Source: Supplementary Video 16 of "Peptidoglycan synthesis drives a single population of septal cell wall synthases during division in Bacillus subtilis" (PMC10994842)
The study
The authors follow single molecules of PBP2B, a transpeptidase that helps build the septal cell wall, in live B. subtilis, and ask how its motion relates to cell wall synthesis and to treadmilling of the cytoskeletal protein FtsZ.

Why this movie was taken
It is one of three films of cells lying flat (unperturbed, drug-treated, and this one). These cells (strain SH203, Δhag) carry FtsZ G106S, a mutant with reduced treadmilling speed. Green is GFP-FtsZ, expressed at a low level to mark division septa; according to the caption it is a single still image merged with the film. Magenta is HaloTag-PBP2B, sparsely labelled with JFX554 dye so that single molecules can be seen. Molecules were tracked by software; tracks passing the authors' filters are drawn in cyan. The yellow arrows and magenta circle are not explained. TIRF imaging, rich medium, 30 °C, 500 ms exposure, one frame per second, clock 00:00 to 02:28 (min:s). Scale bar 1 µm.

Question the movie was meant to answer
How do single PBP2B molecules move relative to the septal axis in cells with this FtsZ mutant?

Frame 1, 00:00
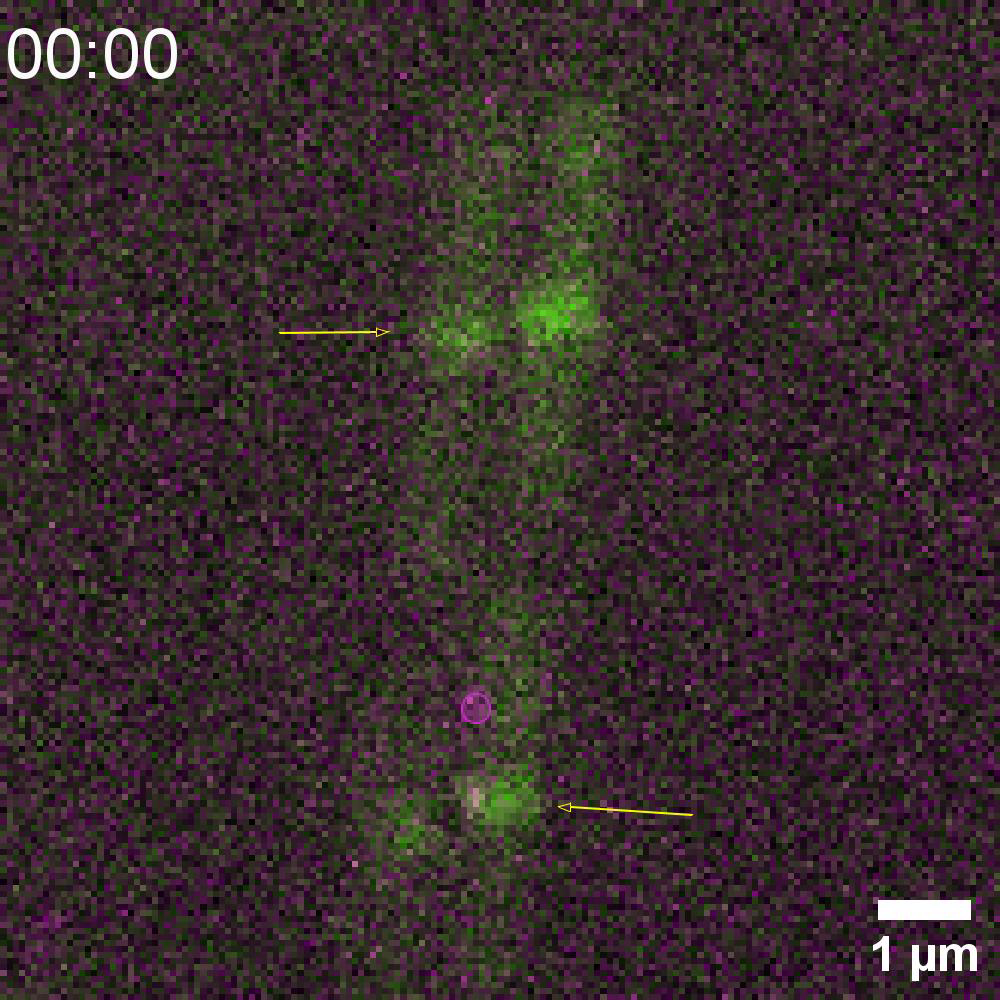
These B. subtilis cells are set up to divide, with FtsZ gathered at septal sites in two rods or chains lying side by side. GFP-FtsZ forms short bands across the cell width, one pair of neighbouring septa about 5 µm from the other, above a weak haze of FtsZ along the cell bodies. FtsZ filaments treadmill around the division site by adding subunits at one end and losing them at the other. PBP2B, anchored in the membrane, crosslinks new septal peptidoglycan outside it, working with the glycan polymerase FtsW. A PBP2B molecule could therefore be carried by treadmilling filaments, driven by wall synthesis, or held still. The G106S mutant slows treadmilling, so it tests whether PBP2B motion depends on FtsZ dynamics. Because FtsZ is a still image here, it marks the septal axis but cannot report treadmilling.

At the start, a compact PBP2B signal overlaps one side of a lower septum, probably one or a few molecules held there. The circled spot, roughly 1 µm off that septum, is too faint to identify confidently. Half-second exposures blur freely diffusing PBP2B, favouring slow or bound molecules, and TIRF shows only the cell face near the glass. No accepted track is drawn yet, so motion remains unknown.

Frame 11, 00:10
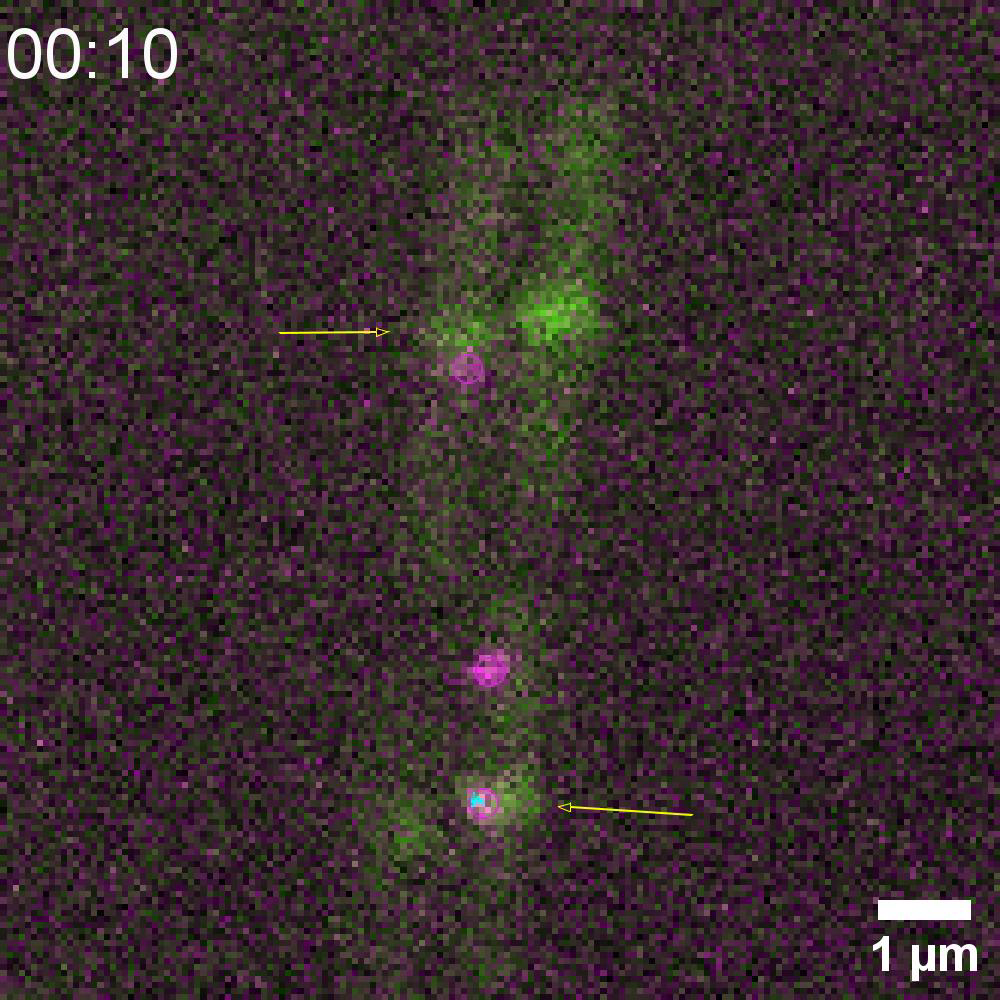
At the lower arrowed septum, one PBP2B molecule, or a small group, stays bound for the whole 10 s and is probably already creeping along the septal axis. It starts at one edge of the FtsZ band and moves inward by about 0.1 µm, roughly 10–12 nm/s, several times the localization error once neighbouring frames are averaged. The accepted track that appears within a few seconds still looks like a tight cluster, because so short a path barely exceeds its frame-to-frame scatter. Septal wall synthesis or slow FtsZ treadmilling could move it; a few more seconds are needed to exclude a wobble.

Elsewhere, PBP2B appears only briefly: a bright signal about 1.4 µm from this septum at 00:10, and weaker ones just beside the upper arrowed septum at 00:02 and 00:09–00:10, barely detectable in between. These are probably diffusing molecules that slow momentarily, though the faintest may be noise. Circles now surround several such spots, so they probably mark software detections rather than one chosen molecule.

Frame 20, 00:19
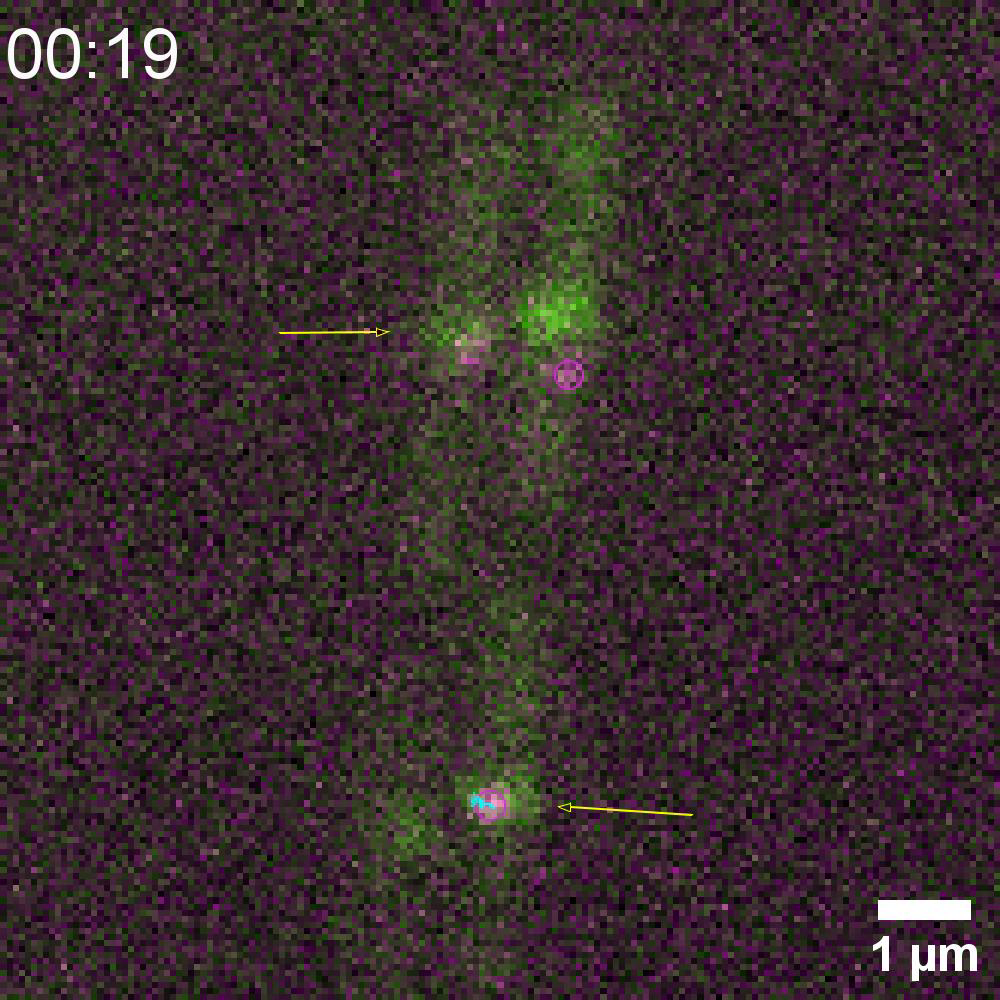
At the lower arrowed septum, the bound PBP2B keeps creeping across the cell width, along the FtsZ band. Its position shifts about 0.1 µm in 9 s, roughly 10 nm/s, in the same direction as before, and the accepted track has stretched from a cluster into a short line about 0.2 µm long lying along the septal axis. Two successive steps the same way favour slow directed motion over wobble about a fixed anchor. Wall synthesis or slowed FtsZ treadmilling could each drive this; the direction alone cannot separate them.

PBP2B at the upper arrowed septum is not as fleeting as I suggested: from 00:12 signal is there in nearly every frame, about 0.25 µm along the cell from the middle of the FtsZ band, wavering within about 0.1 µm without clear progress. It is perhaps one molecule loosely held beside the ring rather than on it. The bright PBP2B away from the septa behaves differently, jumping about 0.35 µm between 00:10 and 00:12, fading at 00:13 and vanishing by 00:14, as expected of a diffusing molecule, though bleaching could end the signal too.

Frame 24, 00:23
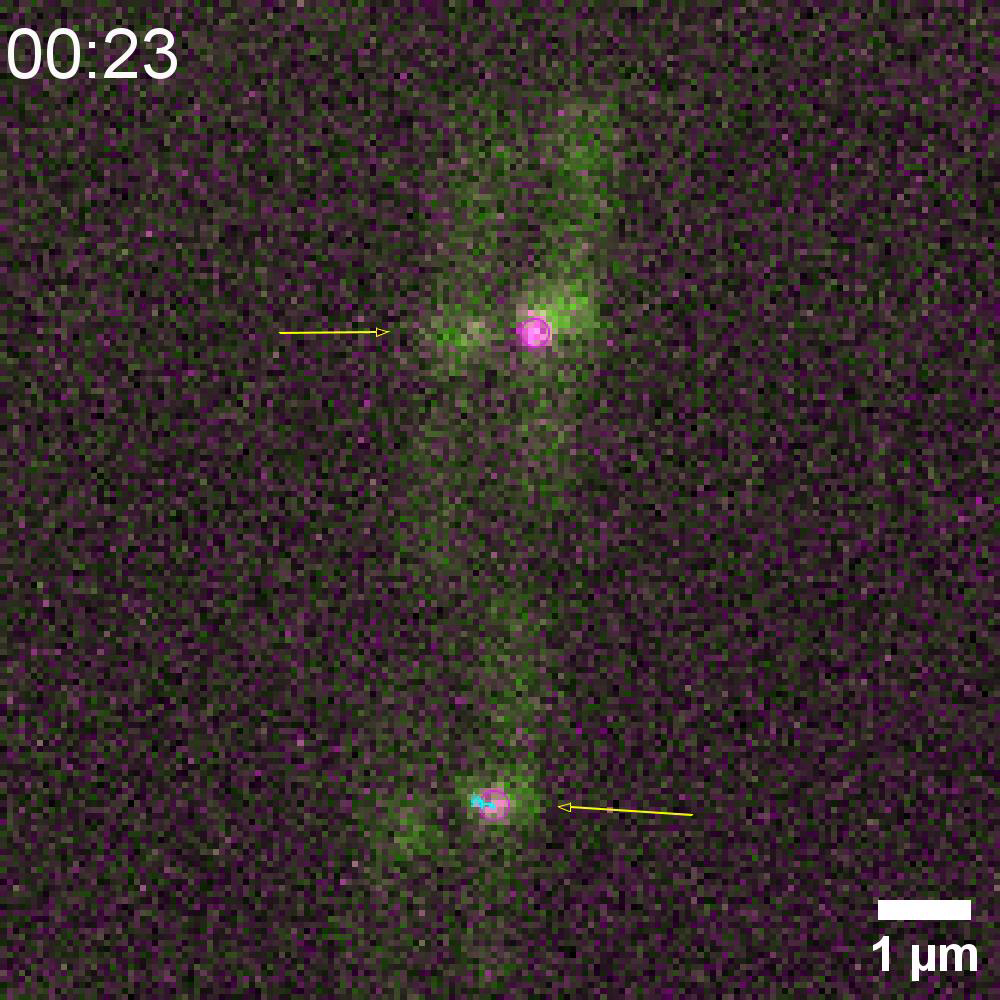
A PBP2B molecule, or a small group, has probably just been captured at the unarrowed upper septum. Weak signal sits about 0.5 µm along the cell from the middle of the FtsZ band at 00:19, reaches the band's margin at 00:20, and becomes much brighter from 00:21. PBP2B smears less when it slows, so the brightening fits diffusion giving way to looser confinement, although a second labelled molecule could have arrived instead. It then shifts about 0.2 µm across the cell in 2 s, reaching the edge of the band by 00:23. At roughly 100 nm/s, this exceeds the median of about 27–28 nm/s reported for treadmilling FtsZ in mature B. subtilis rings (PMC8079713), so it looks more like diffusion along the septum than carriage by slowed filaments. No accepted track is drawn.

At the lower arrowed septum, PBP2B remains bound, moving at most about 0.05 µm in 4 s, which allows the slow creep but does not confirm it. PBP2B at the upper arrowed septum is faint, but its position moves: the signal that sat beside the FtsZ band shifts about 0.2 µm along the cell between 00:18 and 00:20, onto the band itself. If this is the same molecule, it may be joining the ring.

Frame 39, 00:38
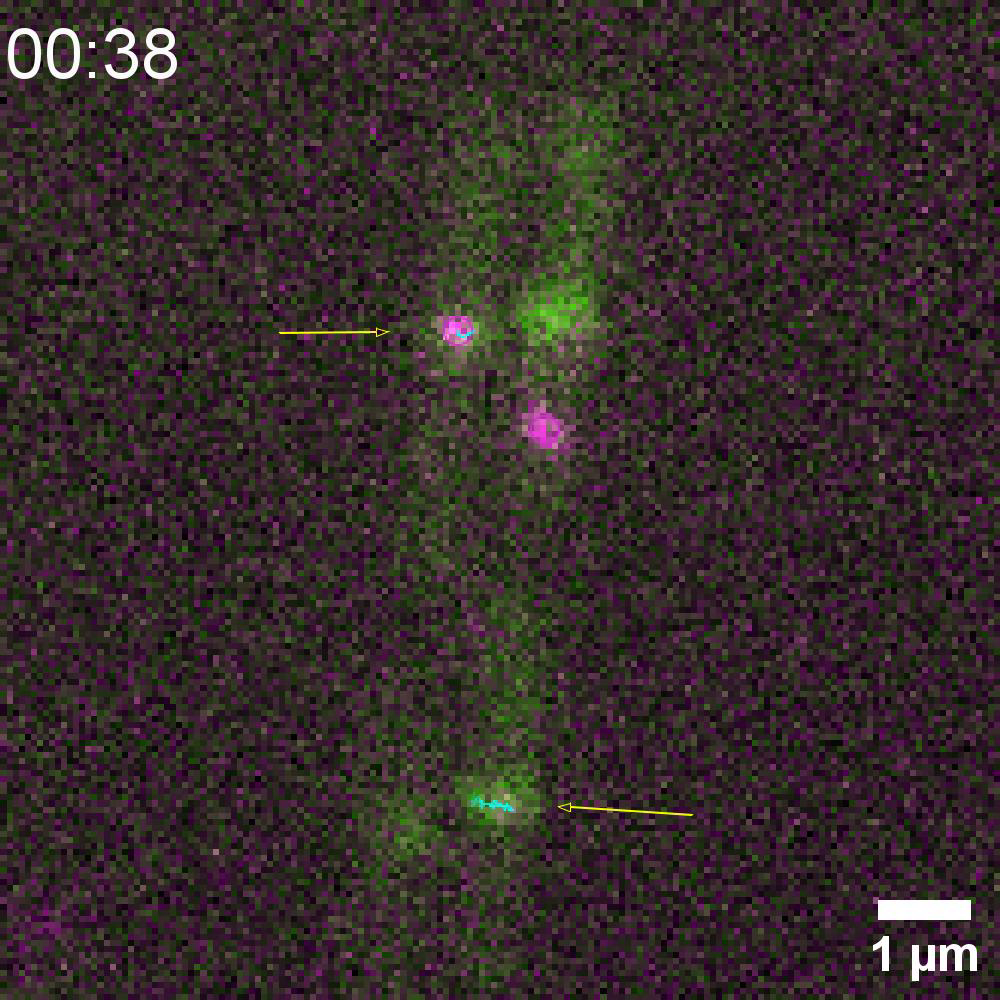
At the lower arrowed septum, PBP2B now shows sustained directed motion along the septal axis: since the start it has moved about 0.37 µm by 00:34, roughly 11 nm/s, always in the same direction, and its track has lengthened to match. This is well beyond localization error, so it strengthens the slow-creep reading. The advance stops at about 00:34, near the far side of the FtsZ band, and the signal dims, though a weak trace remains at that end through 00:38. Bleaching of one label in a group, blinking, or curving away around the cell edge could dim it.

PBP2B at the upper arrowed septum has become more persistent. It shifts about 0.15 µm across the cell from 00:26 to 00:38, at a similar pace but in the opposite direction, and gains an accepted track. Active synthesis could drive both movements, but slowed FtsZ is not excluded.

The "capture" I proposed at the unarrowed upper septum was only a brief encounter: PBP2B lies about 0.6 µm off the band at 00:26 and is nearly gone by 00:28. Another bright signal touches the band's margin at 00:37, and one lies about 1.2 µm away at 00:38; these may be one fast-moving molecule or two.

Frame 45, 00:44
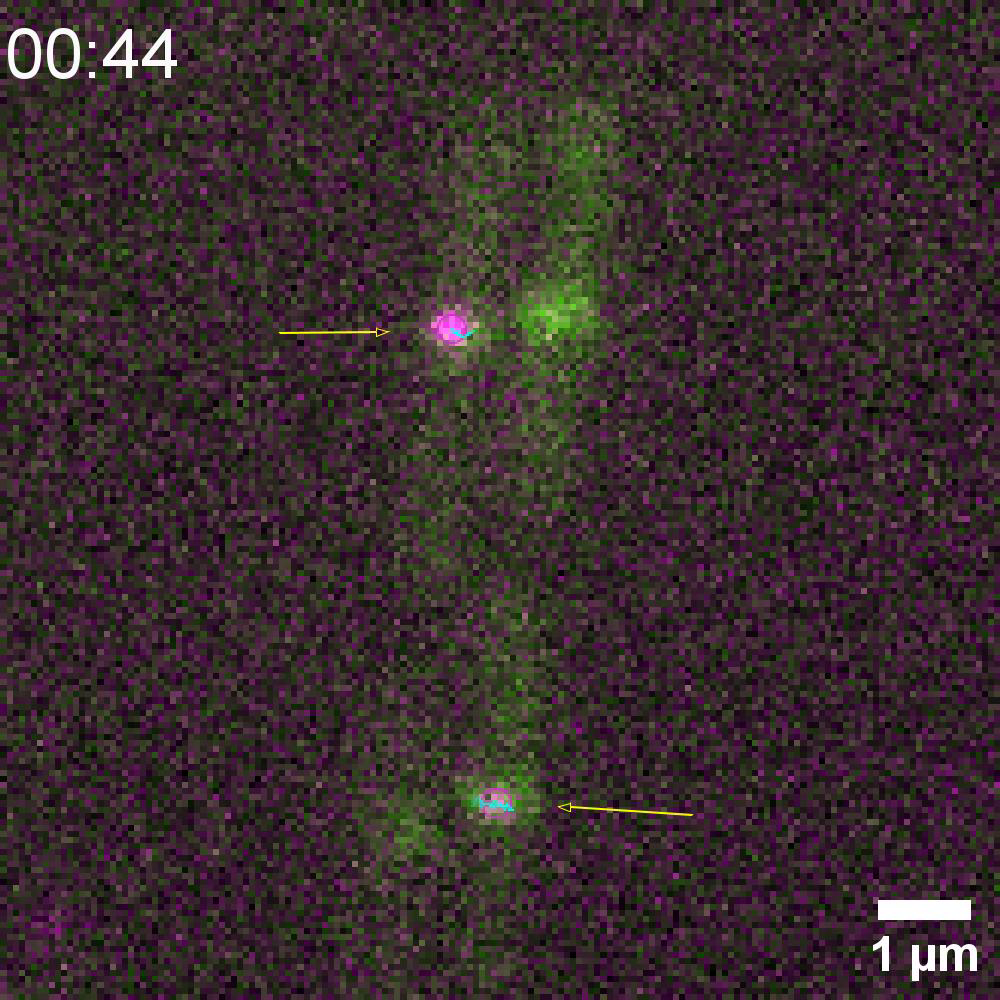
At the lower arrowed septum, PBP2B has turned round. The signal that halted near the far side of the FtsZ band brightens again, with flicker, from 00:40 and slips back along its earlier path by about 0.08 µm by 00:44, roughly 10–20 nm/s and opposite to the first run. A weak trace lasted through the dim spell and the position is continuous, so a single complex reversing is more likely than a fresh arrival, although a second molecule moving the other way is possible. The accepted track shows only the first run. Reversal could mean switching to an oppositely directed FtsZ filament or to another wall strand.

At the upper arrowed septum, PBP2B keeps creeping along the FtsZ band: it brightens and advances about 0.07 µm in 6 s, roughly 12 nm/s, in the same direction as before. The brightening could mean steadier binding, a position closer to the glass, or a second labelled molecule joining it.

In the neighbouring cell, PBP2B away from the septum wavers within about 0.2 µm until 00:41, then jumps about 0.35–0.4 µm, dims and disappears by 00:44, so slowing also occurs off the septum. A separate PBP2B at that cell's septal margin at 00:39 is gone one second later, so at least two labelled molecules were present there.

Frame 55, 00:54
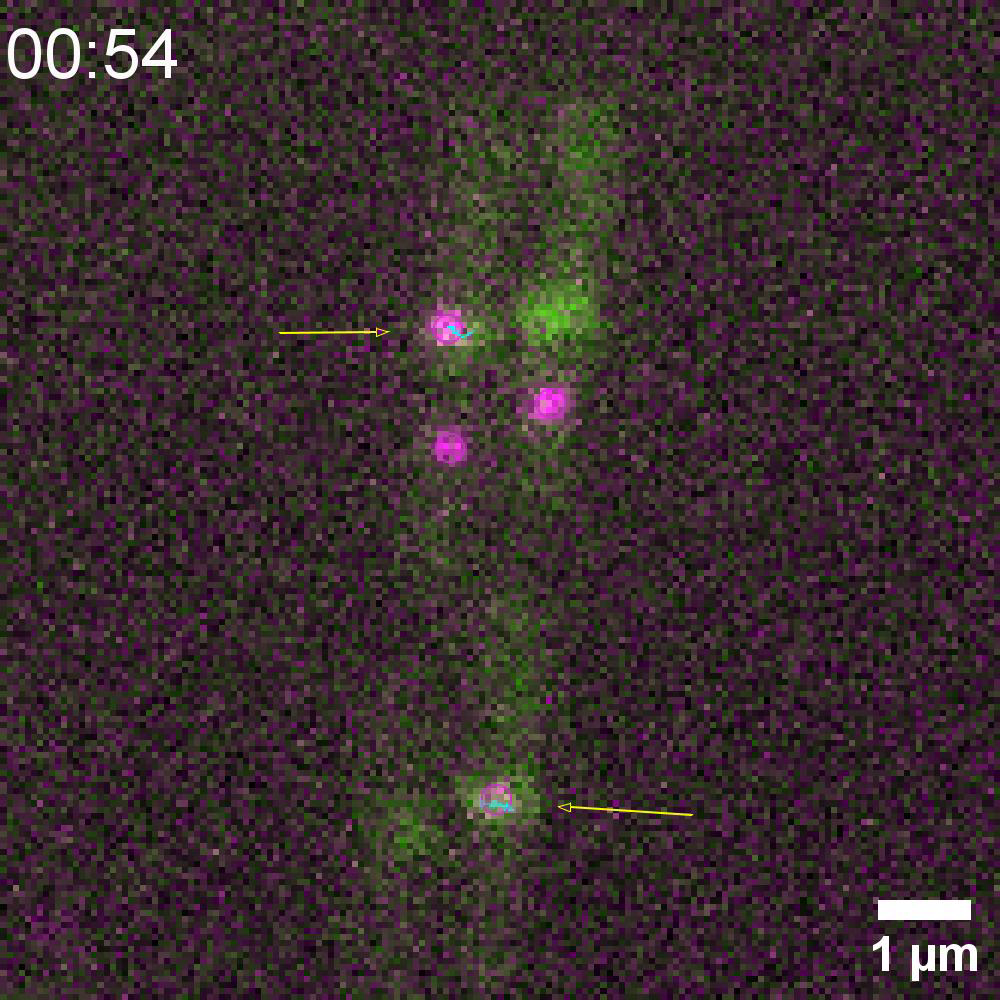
At the lower arrowed septum, PBP2B finishes its backward slide and may be turning again. It retreats about another 0.05 µm until about 00:49, making some 0.17 µm of reverse movement since 00:34, roughly 11 nm/s. It stays put for 3–4 s, then shifts about 0.04 µm outward again by 00:54, close to single-frame error. A retreat as slow and steady as the first run looks like directed movement rather than release and diffusion.

At the upper arrowed septum, the same PBP2B probably stays bound throughout but pauses: it barely moves along the septal axis from 00:44 to 00:50, then gains about 0.05 µm by 00:54 in the same direction. It is also nearing the cell's side, where motion around the curved surface would look foreshortened.

Away from the septa, PBP2B is much less settled. In the neighbouring cell it is bright about 0.9–1 µm from the septum at 00:49, shifts 0.2–0.3 µm, nearly disappears at 00:52, then returns at 00:53–00:54. In the arrowed cell, another becomes visible by 00:50, about 1.6 µm from the septum, and flickers in and out. The septal signal remains bright, so this is probably a separate molecule rather than one released.

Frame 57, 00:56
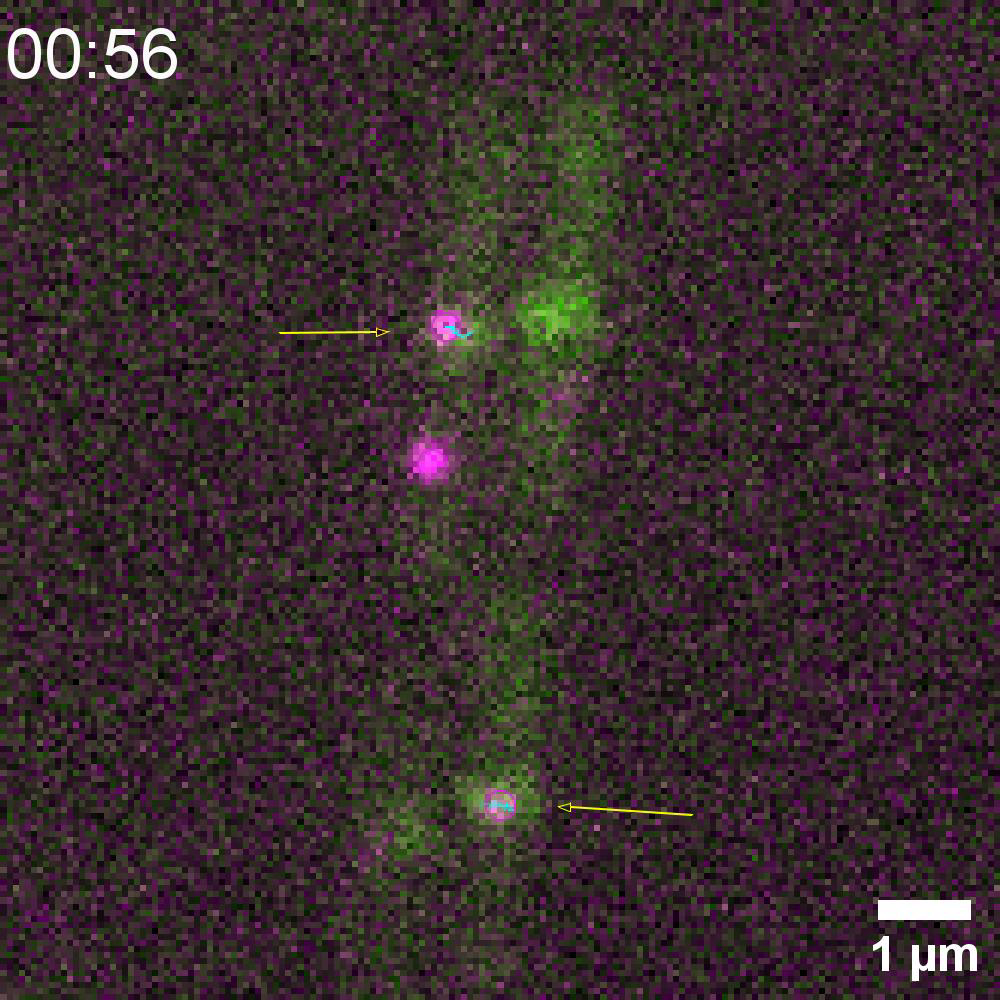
At the upper arrowed septum, PBP2B stays bright and essentially in place over these 2 s, so it is still held. At its recent pace, an advance of 10–25 nm would be too small to resolve, so this interval cannot separate a pause from slow directed motion. The dim PBP2B at the lower arrowed septum also makes no clear progress.

Away from the septa, PBP2B is still diffusing with brief stops. In the arrowed cell, one molecule hops about 0.2 µm obliquely to the cell axis between 00:54 and 00:55, then moves only about 0.05 µm in the next second while appearing brighter. It probably slowed, concentrating its light during the exposure, although moving closer to the glass could also brighten it. In the neighbouring cell, PBP2B shifts about 0.1 µm by 00:55, then all but disappears by 00:56. Renewed fast diffusion, blinking or bleaching could each explain that loss. Neither molecule moves toward a septum, so neither shows recruitment.

